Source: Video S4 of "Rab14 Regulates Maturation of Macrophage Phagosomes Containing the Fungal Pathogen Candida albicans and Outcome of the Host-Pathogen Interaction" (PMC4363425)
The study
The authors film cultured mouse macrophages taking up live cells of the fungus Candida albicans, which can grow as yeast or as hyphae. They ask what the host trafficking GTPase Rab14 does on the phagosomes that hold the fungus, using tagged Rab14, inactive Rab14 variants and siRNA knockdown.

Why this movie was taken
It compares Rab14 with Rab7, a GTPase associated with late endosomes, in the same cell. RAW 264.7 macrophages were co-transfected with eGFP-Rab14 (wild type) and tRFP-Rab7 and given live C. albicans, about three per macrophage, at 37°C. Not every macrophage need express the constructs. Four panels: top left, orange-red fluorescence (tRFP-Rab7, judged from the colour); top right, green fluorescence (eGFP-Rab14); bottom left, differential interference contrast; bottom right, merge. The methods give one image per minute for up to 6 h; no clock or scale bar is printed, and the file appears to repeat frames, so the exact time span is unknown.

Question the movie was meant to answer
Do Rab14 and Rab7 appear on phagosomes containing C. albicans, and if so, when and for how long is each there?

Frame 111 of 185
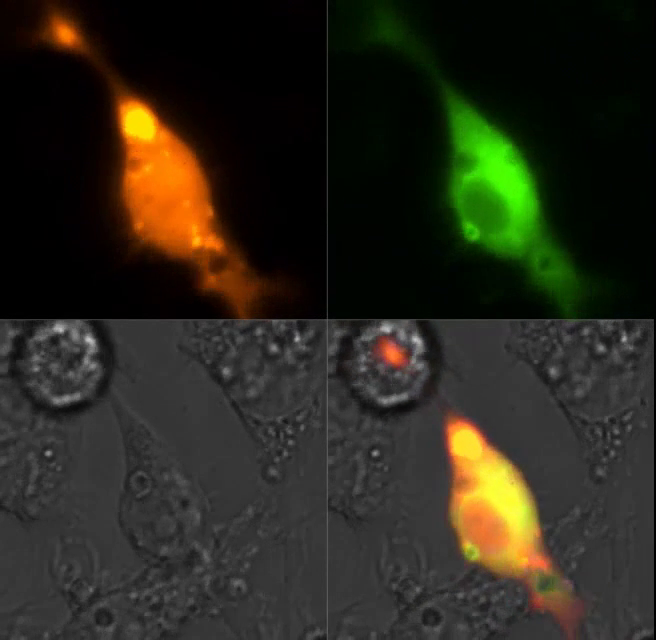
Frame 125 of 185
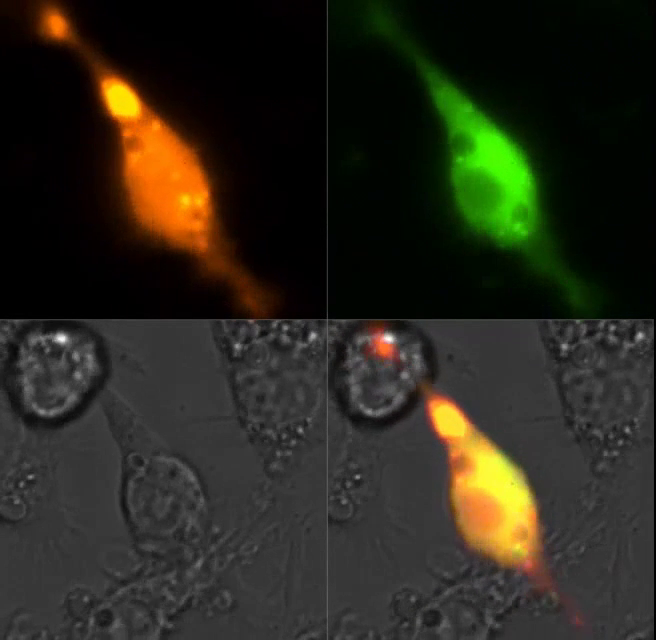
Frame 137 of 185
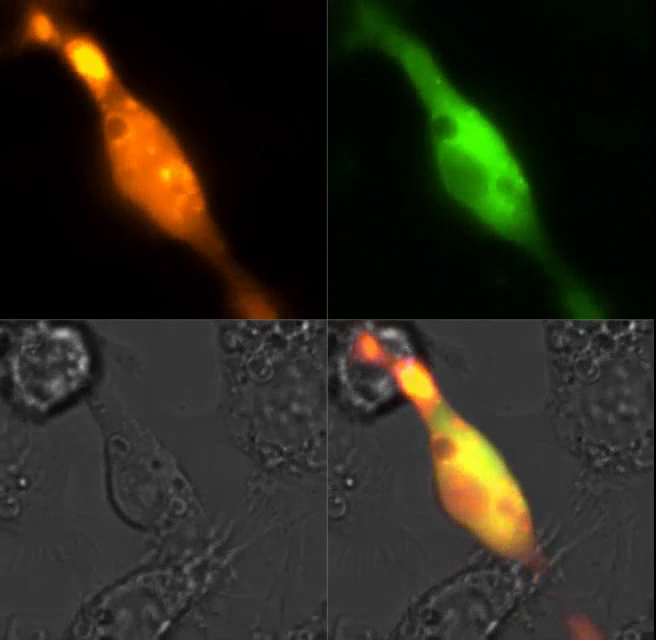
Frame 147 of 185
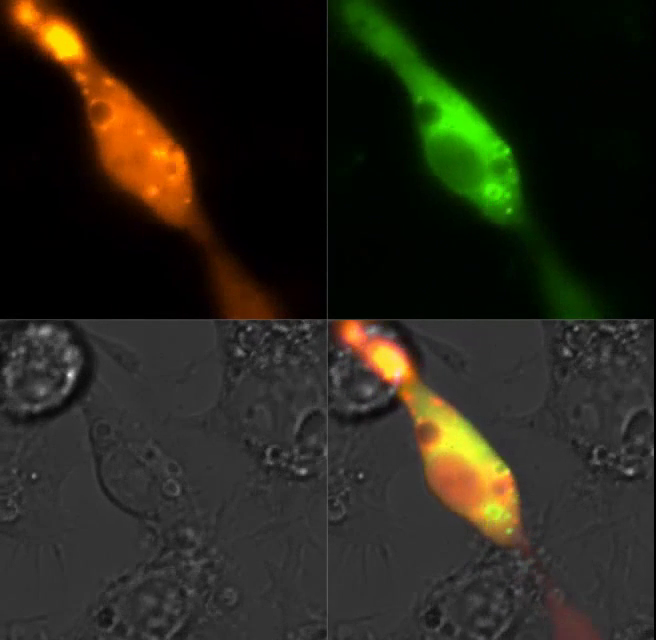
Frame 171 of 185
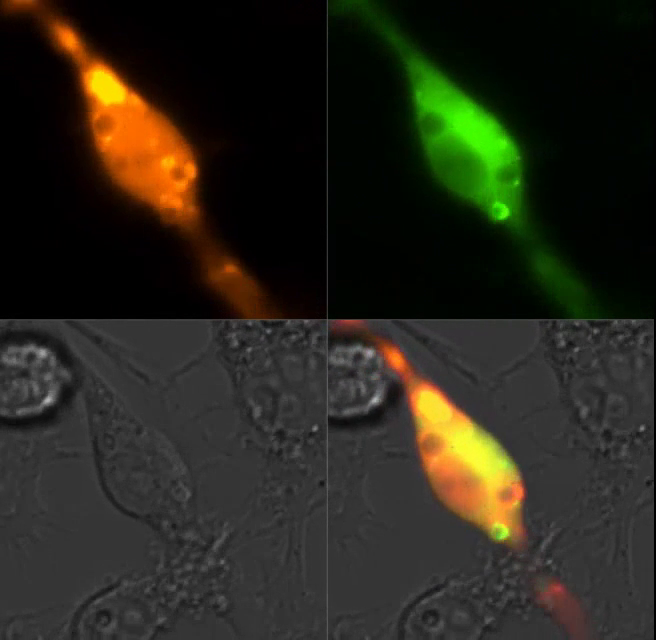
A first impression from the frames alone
Small compartments with no visible yeast carry strong Rab14 rings, as bright as or brighter than those on the yeast vacuoles. Seen: small eGFP-Rab14 rings form at several separate places (about 105-111, 147-151, 167-172, 177-183, and a faint one at 31). None has a wall-like body in DIC or a matching Rab7 ring. Fine protrusions lie near the margin around the time of the 105-111 ring. Inference: Rab14 may mark new macropinosomes or enlarged early endosomes in general, with fungal phagosomes as one case. Uptake of Candida might also stimulate macropinocytosis. Established: Rab14 works in Golgi and early endosomal traffic, so such rings are plausible but could be enlarged by overexpression.

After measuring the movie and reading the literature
One small Rab14 ring has no visible yeast
In the one macrophage filmed here, the trafficking protein Rab14 formed one clear bright ring around a small compartment where no yeast could be seen (1 of 3 sites measured), most likely an ordinary early endosome or drinking vesicle, though its content was never tested.

The tests that would decide what these rings are (a fluid tracer, labelled yeast wall, endogenous Rab14, a film without yeast) cannot be run on this movie. What follows is what can be seen.

The first reader reported several small Rab14 rings without yeast. Of three sites measured, one holds up, one is probable and one fails, all in one cell.

Ring B, at the lower end of the nucleus, starts as a spot at frame 141, is hollow at 147-153 and 159, looks filled at 161-167, is hollow again at 171-173 and collapses by 177. An unseeded detector over all 76 distinct images gave it the five highest scores (37.6 to 21.4; median 4.2), yet it exceeds the 95th percentile in only 7 of 14 images, so continuity is inferred. It is about half the width of the yeast rings; its contrast overlaps theirs (1.24-1.46 against 1.14-1.38). No Rab7 ring is found in 5 of 5 images, while the Rab7 ring on yeast 2 is found. Against the simple reading, a Rab7 spot touches B at 151-153, and transmitted-light contrast rises above background in 2 of 7 images. No closed wall is visible, but a neighbour's debris lies there.

Ring A, at the left margin at 105-113, is coherent by eye but scores within background, and its red contrast exceeds green at 107. Ring C, beyond yeast 2, coincides with a round body in transmitted light at 141-147 and has almost equal red and green rings: cytosol pushed aside explains much of it.

For B, an early endosome or small macropinosome in a Rab14 stage is most likely (about 50%). Vesicles enlarged by overexpression, membrane exchanged with phagosome 2 and a hidden particle remain open. Cause and any effect of Candida are untested.

No clear free ring was seen by eye in the three other movies: S1 has dots and blobs on phagosomes, S2 was seen in overview, and the inactive mutant in S3 has dark vacuoles and a Golgi-like ring.

Fig 7A's bottom row prints ring B without remark. The paper already cites Rab14 on early endosomes and shows it on bead phagosomes. Nearest other work opened covers Rab14 endosomes recruited to phagosomes and macropinosomes docking on yeast phagosomes in Dictyostelium. What is left is one real, largely expected detail.

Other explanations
1. Overexpression-enlarged or clustered Rab14 vesicles (Golgi or endosome), about 20%. For: bright diffuse eGFP-Rab14; B switches between spot, disc and ring. Against: few, transient rings.
2. Membrane exchanged with yeast phagosome 2, about 15%. For: B and several dots appear close to it at 141-149; dots cluster on phagosomes in S1. Against: no fusion or fission resolved.
3. Out-of-focus fungal fragment or other particle, about 13%. For: DIC contrast above background in 2 of 7 images at B; ring C does coincide with a DIC body. Against: no closed wall at B.
4. Noise, saturation, bleed-through or bad pixel, about 2% for B (five top detector scores, no matching red ring); about 20% for A; cytosol exclusion likely explains much of C.

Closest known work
Nearest: PMC4363425 (opened): same movie, ring B printed in Fig 7A; Rab14 on yeast and 6-um bead phagosomes, and on early endosomes as prior knowledge. Left as new: only the note that one small ring with no visible yeast and no Rab7 ring occurs in this cell.
PMC7793786 (opened, Rab14 passages): Rab14/IRAP endosomes recruited to phagosomes in dendritic cells; different cell, no large free rings in the passages read.
PMC13143211 (opened): dextran-filled macropinosomes dock and fuse with yeast phagosomes in Dictyostelium; no Rab14 passage returned.
PMC4179697, PMC8203412 (opened): macropinosomes/RAW264 endocytosis; the word Rab14 was not found.
PMC2726762 (abstract only): Rab21 transient on RAW264 macropinosomes before Rab7; different Rab.
PMC10987540 (abstract only): Rab14-positive early-endosome buds.

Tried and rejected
The first seeded fit locked onto the cell edge for ring C and yeast 1; those rows were discarded and yeast 1 refitted. An unseeded run was polluted by a bad pixel and repeated with it masked. The detector covers radii 4-7 px, so it is not a fair detector of the larger yeast rings; it found yeast 2 at 117 with 13.0. Its percentiles include ring B. Noise rejected for B, not for A. First reader's 'none has a body or Rab7 ring' rejected for C and not shown for A. Stimulation of macropinocytosis by Candida: no yeast-free film, untestable. Rings in S1-S3 were not counted by detector. Duration in minutes is not fixed.

